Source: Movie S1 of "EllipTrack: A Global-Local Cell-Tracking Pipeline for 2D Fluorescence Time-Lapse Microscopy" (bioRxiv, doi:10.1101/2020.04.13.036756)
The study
The authors present software that segments fluorescent nuclei as ellipses, links them into lineages over the whole movie, then applies a local track-correction step. They compare it with other cell trackers on movies of several cell lines.

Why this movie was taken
It shows four trackers run on the same film (dataset MCF10A-1): untreated human MCF10A mammary epithelial cells in full growth medium, 10X objective. Grey is the nuclear marker H2B-mTurquoise. All panels show the same cropped region (700 × 700 pixels, about 12% of the movie): A, EllipTrack with local correction; B, BaxterAlgorithm; C, Cappell et al.; D, iLastik. Outlines are segmented nuclei; numbers are track IDs (green, regular cell; blue, mitosis; red, apoptosis, as called by the tracker). Orange arrows mark tracking mistakes found by manual checking, excluding errors due only to segmentation; each panel title gives the running total. One frame per 10 min, 288 frames, clock 00:00 to 47:50 (h:min). Jitter was not corrected. No scale bar.

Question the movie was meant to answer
How do the four trackers compare in following the same cells over two days, and where and when do mistakes occur?

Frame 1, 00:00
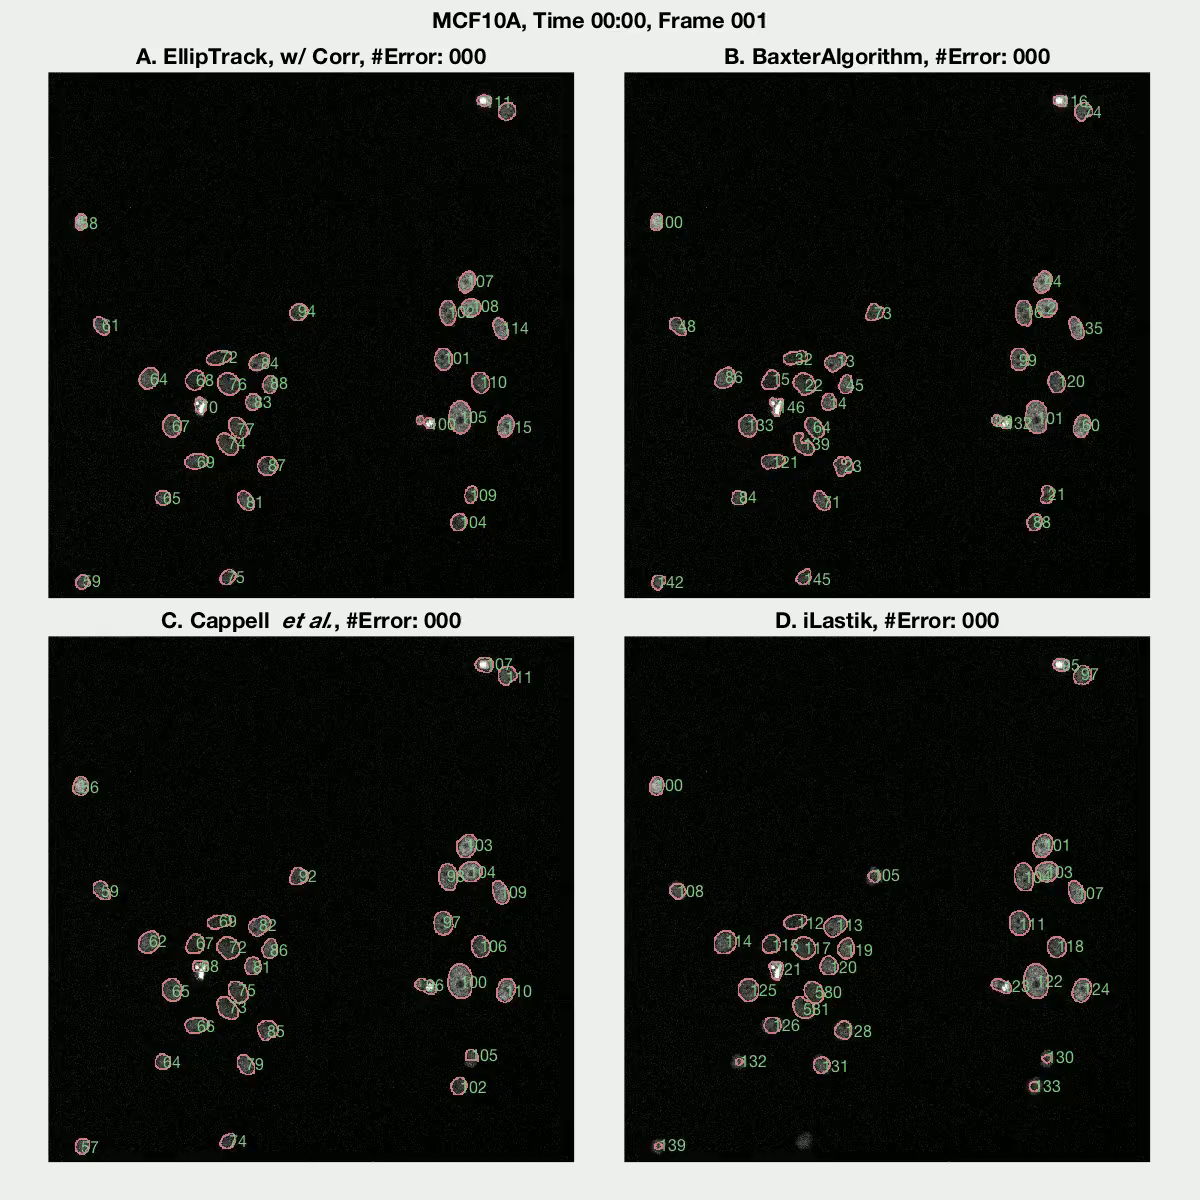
These are MCF10A cells, non-transformed human mammary epithelial cells seen only through their chromatin. H2B-mTurquoise is built into nucleosomes, so each nucleus's signal follows its DNA content and packing: diffuse in interphase, compact and bright when chromosomes condense for mitosis or when a dying nucleus collapses. MCF10A cells in full medium, with EGF and insulin, are known to crawl actively and divide roughly every 16 to 20 h, so two days should allow two or more rounds of division. The four panels show the same cells. Migration, crowding, division and death will test whether each tracker keeps a cell's identity and joins daughters to mothers.

The culture is now sparse. About thirty nuclei form one loose island, a second looser group and a few isolated cells, with much open substrate for spreading. Most are smooth, dim ovals, as expected in interphase. One in the second group is much larger, possibly G2 or polyploid; size alone cannot decide. Three small, very bright bodies contain condensed chromatin, two of them irregular or fragmented. They could be dividing or dying, since one frame cannot tell separating chromosomes from a collapsing nucleus. All trackers label them regular, and no linking errors are possible yet.

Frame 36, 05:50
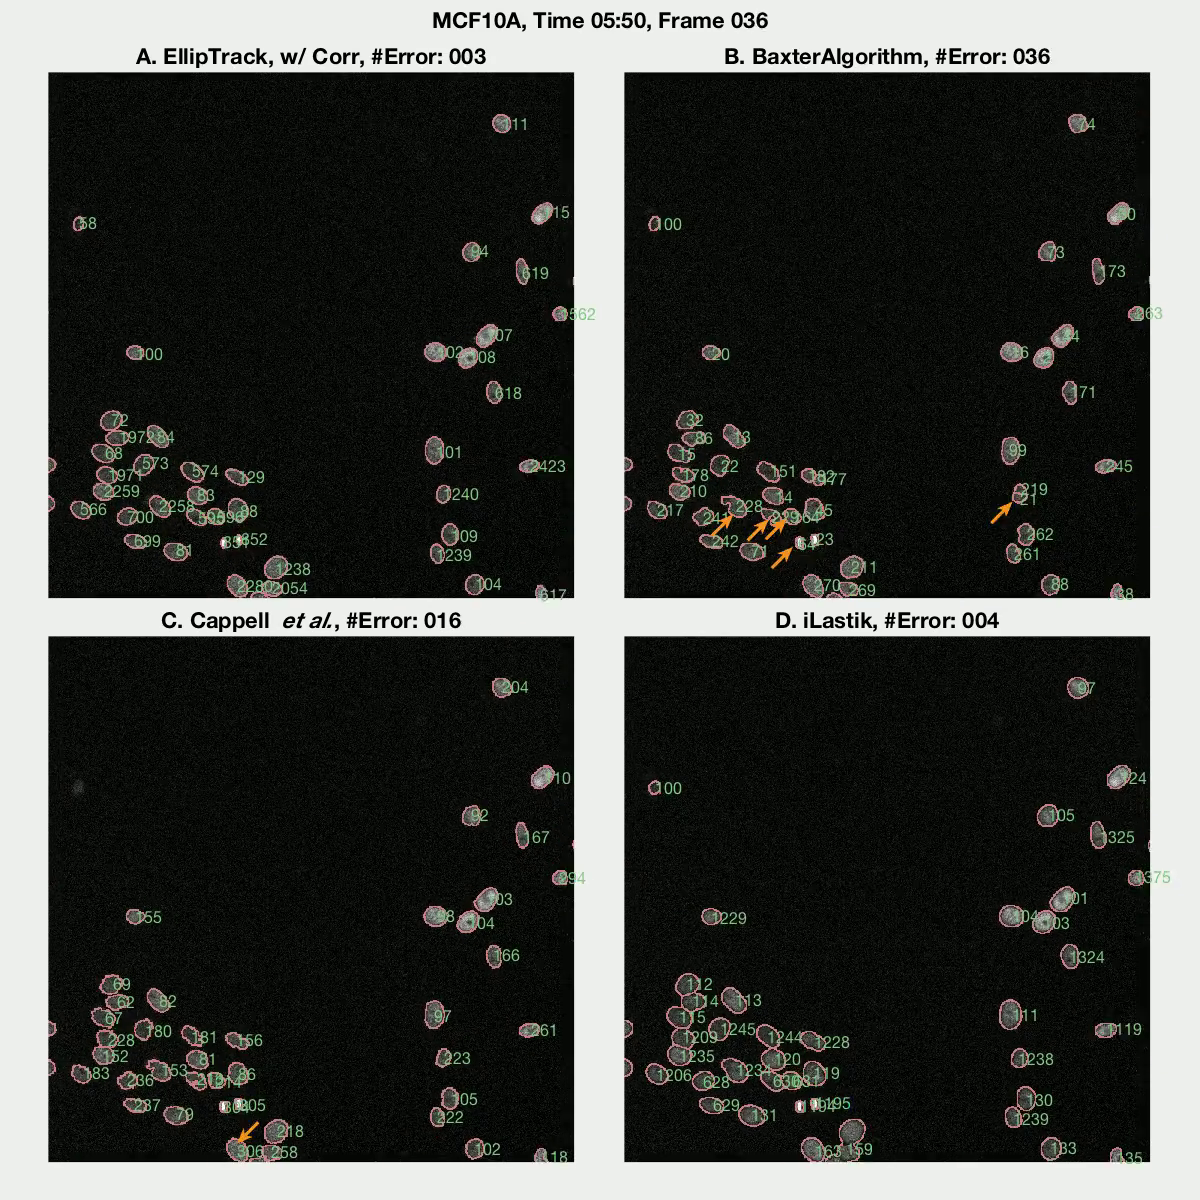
The culture is mostly proliferating. The two irregular bright bodies were mitotic cells: within an hour each is replaced by two dim nuclei, as chromatin decondenses in newborn G1 daughters. More cells in both groups then condense and divide, and by 05:50 a pair of short, bright, parallel plates at the island's lower margin marks another late anaphase or telophase. The third bright body instead dims and disappears by about 04:00 without yielding daughters, probably a death (iLastik called apoptosis at 03:00). A second cell, isolated above the left island, is probably dying too: since 02:40 its nucleus has shrunk by half and lost about two thirds of its H2B signal without moving or dividing.

The other cells migrate. The left island moves together toward the corner while that fading nucleus stays put, so stage jitter cannot explain the shift. One lone cell crosses the gap to join the other group, and the very large nucleus leaves the field undivided.

Division packs daughters close together, and BaxterAlgorithm's current mistakes cluster in that dense island. Totals are 3 for EllipTrack, 36 for Baxter, 16 for Cappell and 4 for iLastik.

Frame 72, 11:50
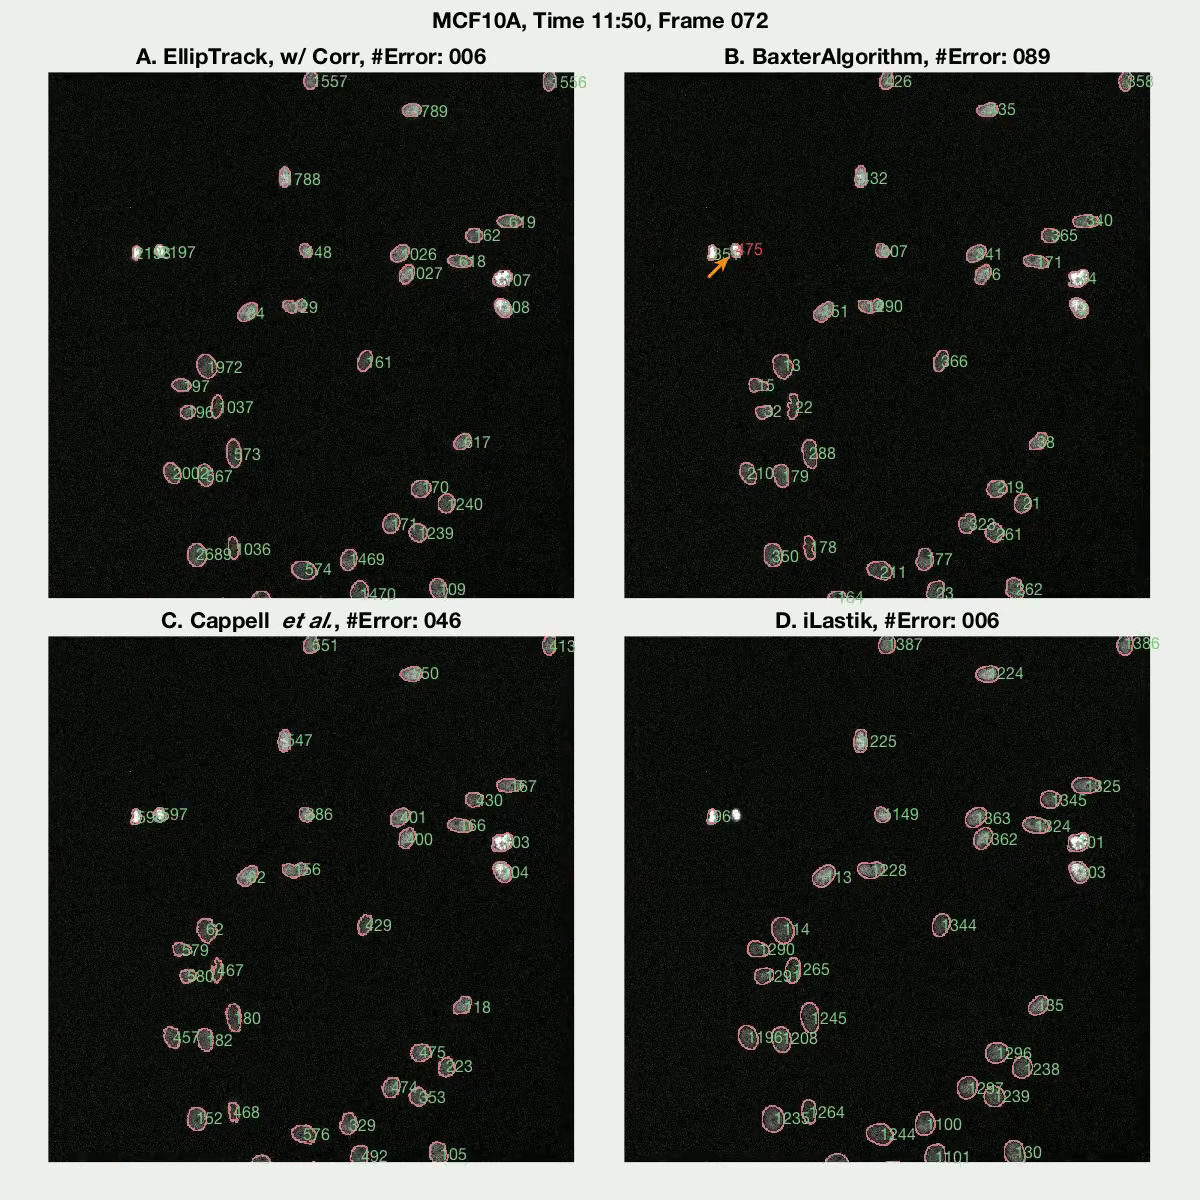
The second group is passing through a wave of mitoses. Three of its nuclei are each replaced by two smaller, dimmer ones by about 08:50; a fourth, bright and compact at 09:50, is a pair by 10:30, and those daughters then crawl far apart. Two large neighbours there carry nearly twice the typical H2B signal, as expected in G2, and have just compacted by about a quarter. Neither shows condensed chromosomes yet, and one keeps a dark centre, probably a nucleolus, so an approach to mitosis is only likely. Elsewhere, a lone cell that came in from the left shows two separated condensed chromatin masses, in anaphase or telophase.

The fading nucleus above the left island loses its last signal by about 06:50; EllipTrack and iLastik call it apoptotic at 06:00, supporting a second death. The island itself becomes crowded until about 08:50, then loosens into a trail. Many cells cross the lower edge, so fewer nuclei here does not mean death. Probably active motility and weakened contacts let them scatter.

Baxter and Cappell errors cluster in the crowded island and around divisions; Baxter calls condensed mitotic chromatin apoptotic at 09:50 and again now. Totals are EllipTrack 6, Baxter 89, Cappell 46 and iLastik 6.

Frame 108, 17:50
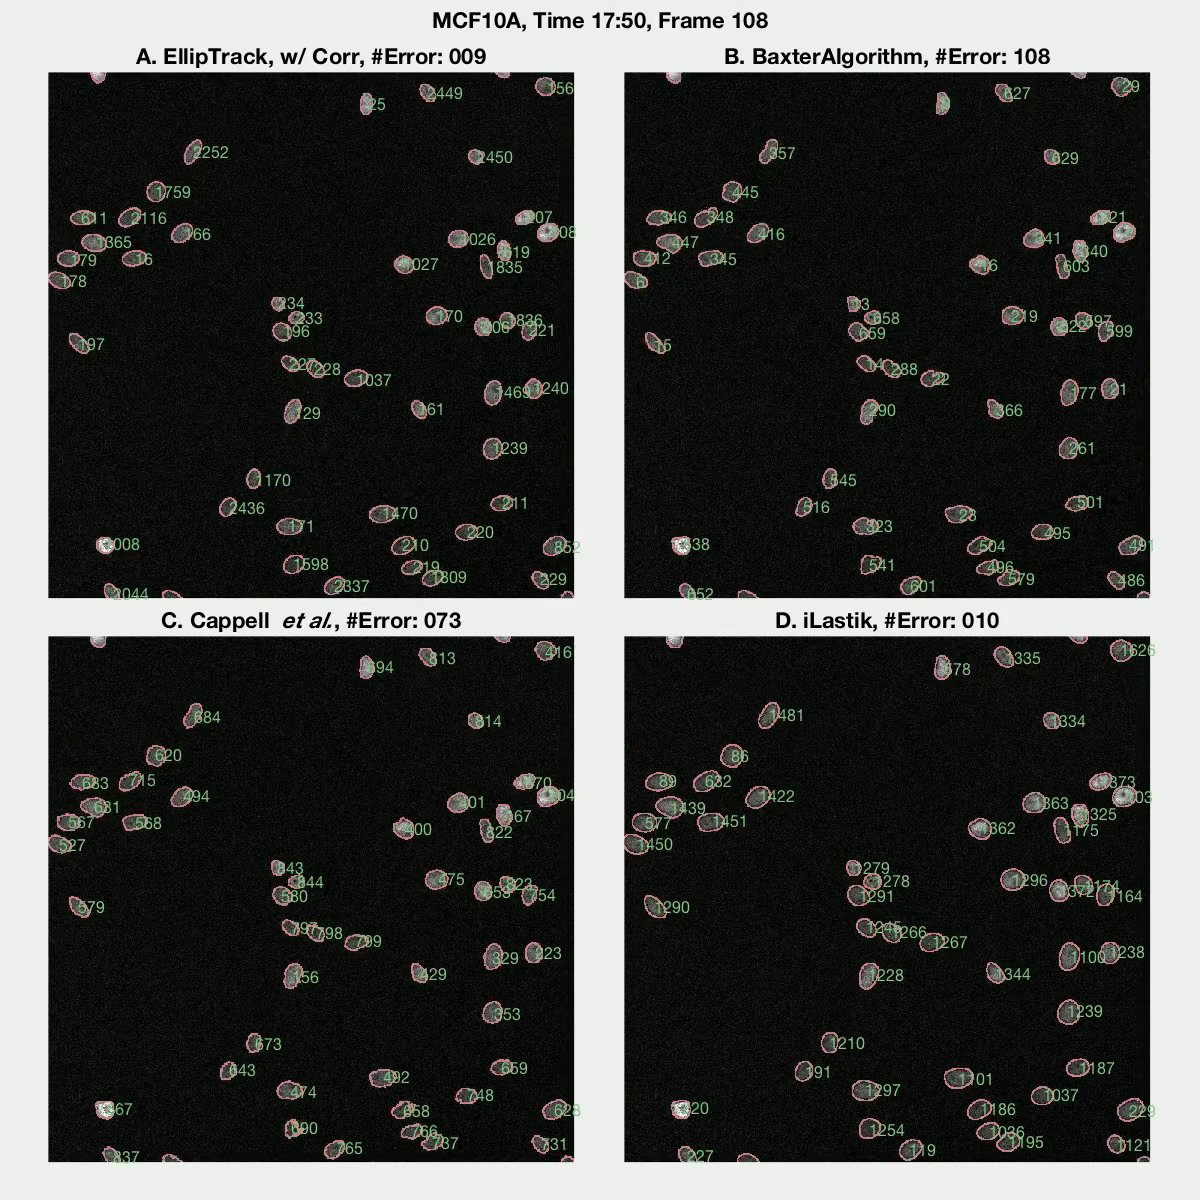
The culture keeps cycling while its cells roam. Of the two large compacting neighbours, one condenses fully by 12:30 and divides at about 13:30. The other re-expands by 13:00 and stays a single large nucleus, with the dark-centred, ring-like H2B pattern it had before. Because it never showed condensed chromosomes, it probably did not enter mitosis. The lone cell completes its division: the two masses lie against each other and tumble together as they dim, leave through the top at about 13:30, and EllipTrack follows both daughters back into view, at 14:00 and 15:30.

Elsewhere, condensed pairs at 13:50 and 16:50 dim within an hour and crawl apart, as daughters decondense chromatin and respread. Another cell becomes two small nuclei by 17:50, while a bright compact nucleus near the lower left is probably in early mitosis. A loose group also migrates in from the left.

All four trackers err at 16:50 where newborn sisters press against a neighbour, making identities ambiguous. Totals: EllipTrack 9, Baxter 108, Cappell 73, iLastik 10.

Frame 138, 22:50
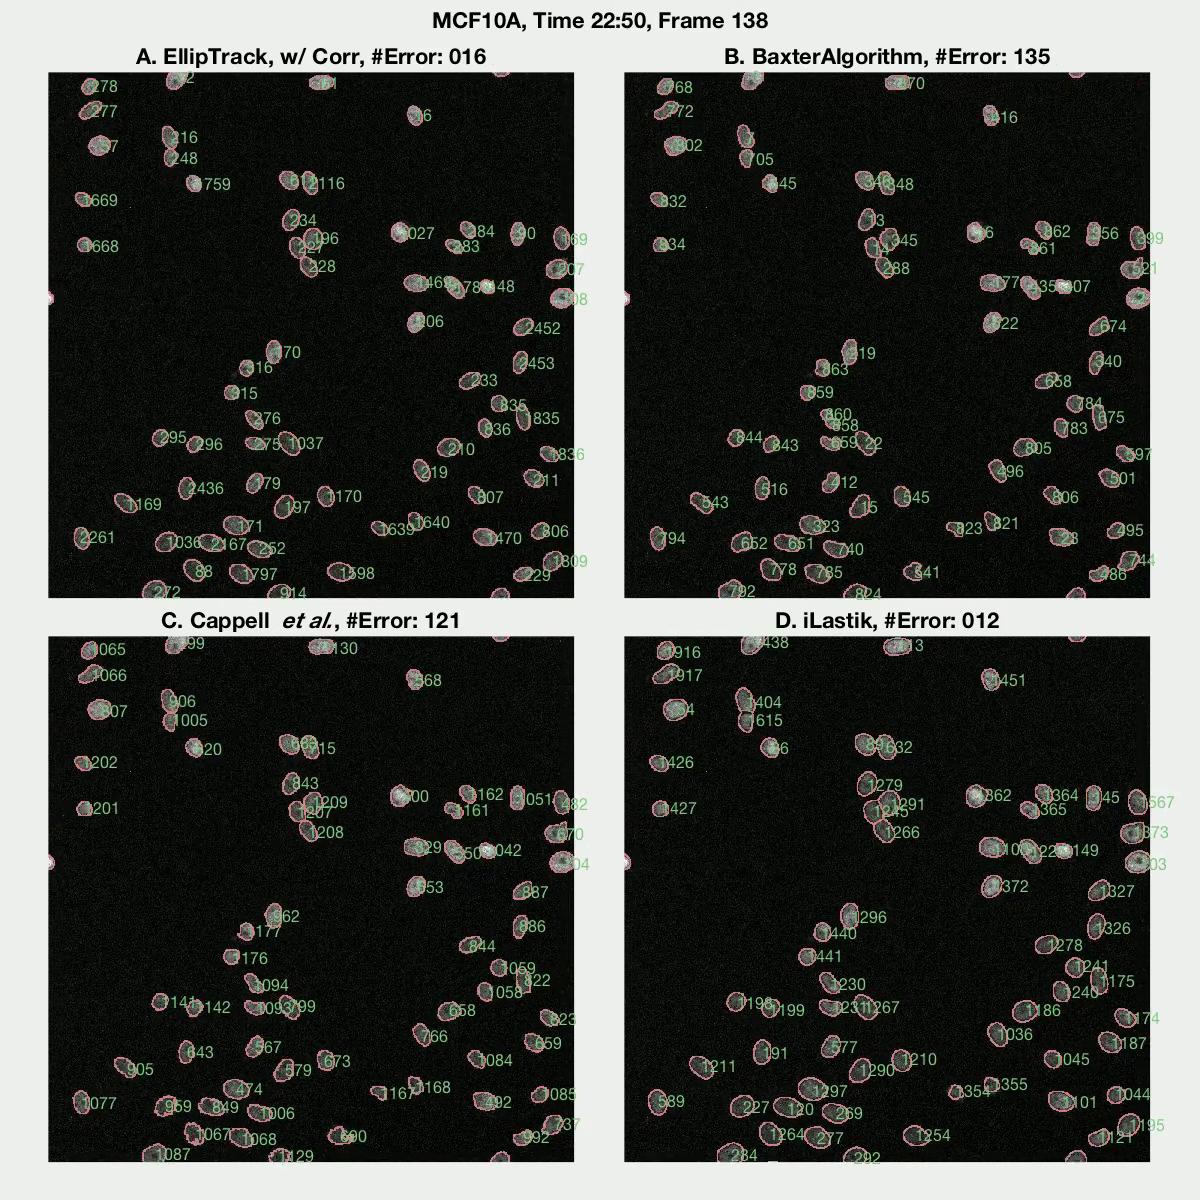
The culture is in a dense run of divisions, and nuclei rise from roughly 50 to nearly 70, although immigrants add to this. At least ten cells complete mitosis in view. Most are caught between 21:10 and 22:20 as bright plates or pairs, consistent with metaphase and anaphase, and within about 50 minutes each is two dim daughter nuclei. Sisters born near the left margin separate quickly, so renewed motility probably follows soon after chromatin decondenses.

The bright lower-left nucleus was in early mitosis: it is two condensed masses by 18:10. Its daughters do not part; they dim, overlap and leave together through the left edge by about 19:20. A larger bright oval nucleus crawls in from the left at 20:00 and is largely out of view again by 22:20. It is smooth and moving, so it is probably a living interphase cell. Its H2B signal is about twice the typical value, which could mean G2 DNA content, polyploidy or high reporter expression. The large ring-like nucleus remains undivided.

Cappell gains most errors, calling newborn daughters apoptotic at 22:00. Totals: EllipTrack 16, Baxter 135, Cappell 121, iLastik 12.

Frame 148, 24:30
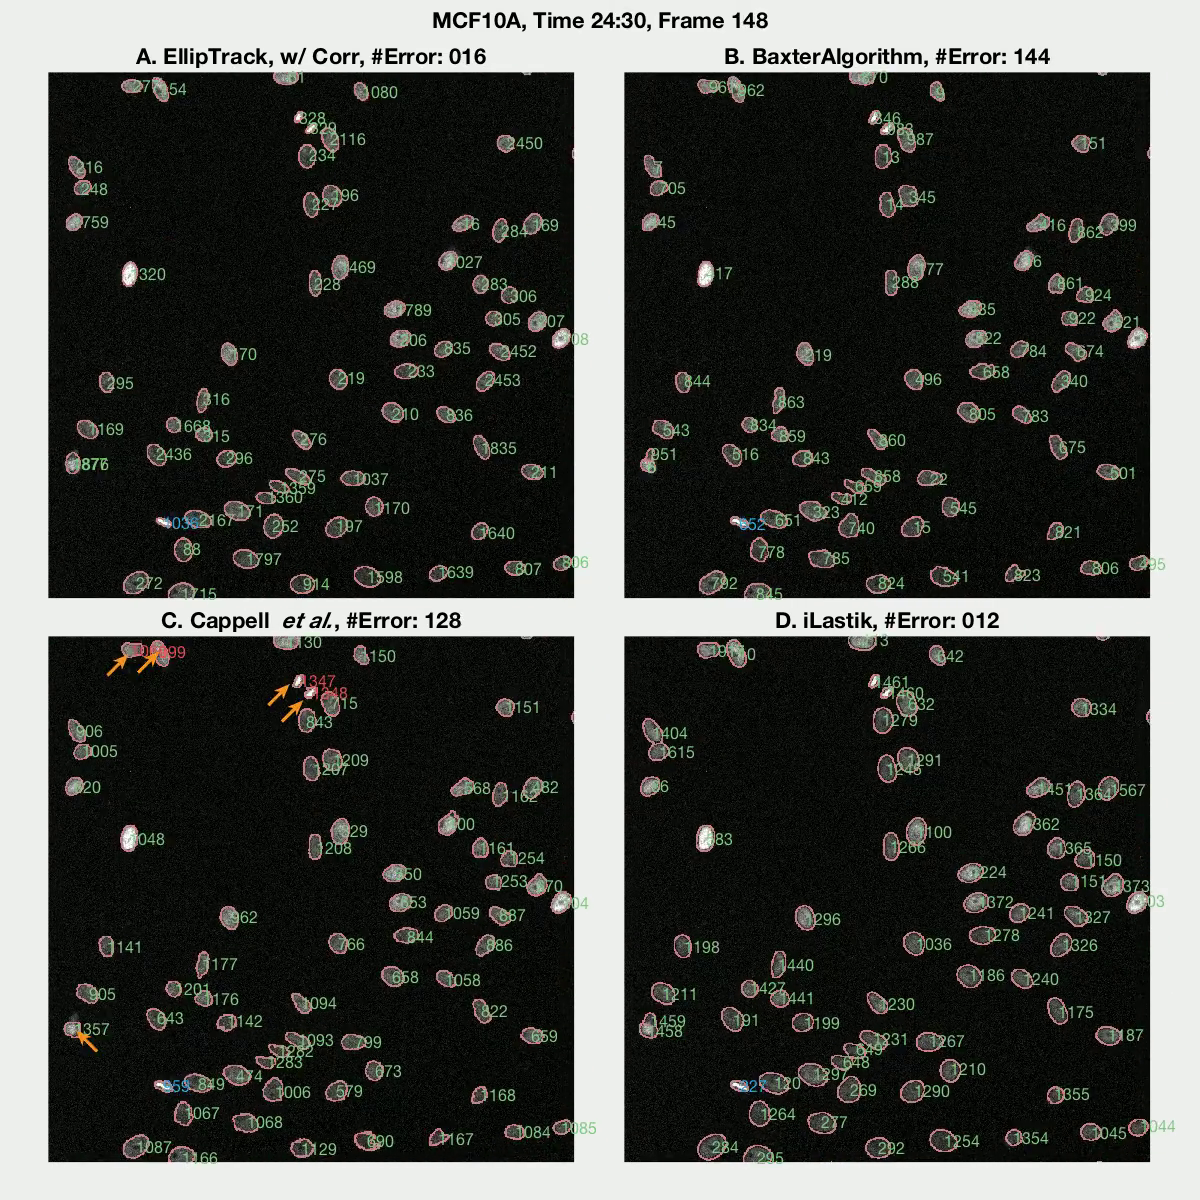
Mitosis continues cell by cell rather than in a synchronous wave. Two cells divide completely and a third is separating its chromosomes. In the group nearest the ring-shaped nucleus, a compact nucleus forms a narrow plate at 23:10 and is two condensed masses ten minutes later, so anaphase fits within one frame; by 23:40 both are dim daughters. A cell in the lower group follows from 23:20. Near the top, another forms a plate at 24:10 and is a bright, still-condensed pair now, while a lower-left cell shows a thin metaphase-like plate.

The large bright oval, mostly beyond the left edge since 22:20, returns by 23:40, still smooth and moving. It holds more than twice the typical H2B signal, so it is a viable cell with high H2B or extra DNA, perhaps nearing mitosis. The ring-shaped nucleus stays undivided. One of the newborn left-margin sisters crawls roughly ten nuclear lengths toward the lower group while the other exits.

EllipTrack (16) and iLastik (12) add no errors. Baxter reaches 144 and Cappell 128, partly by calling the separating pair apoptotic.

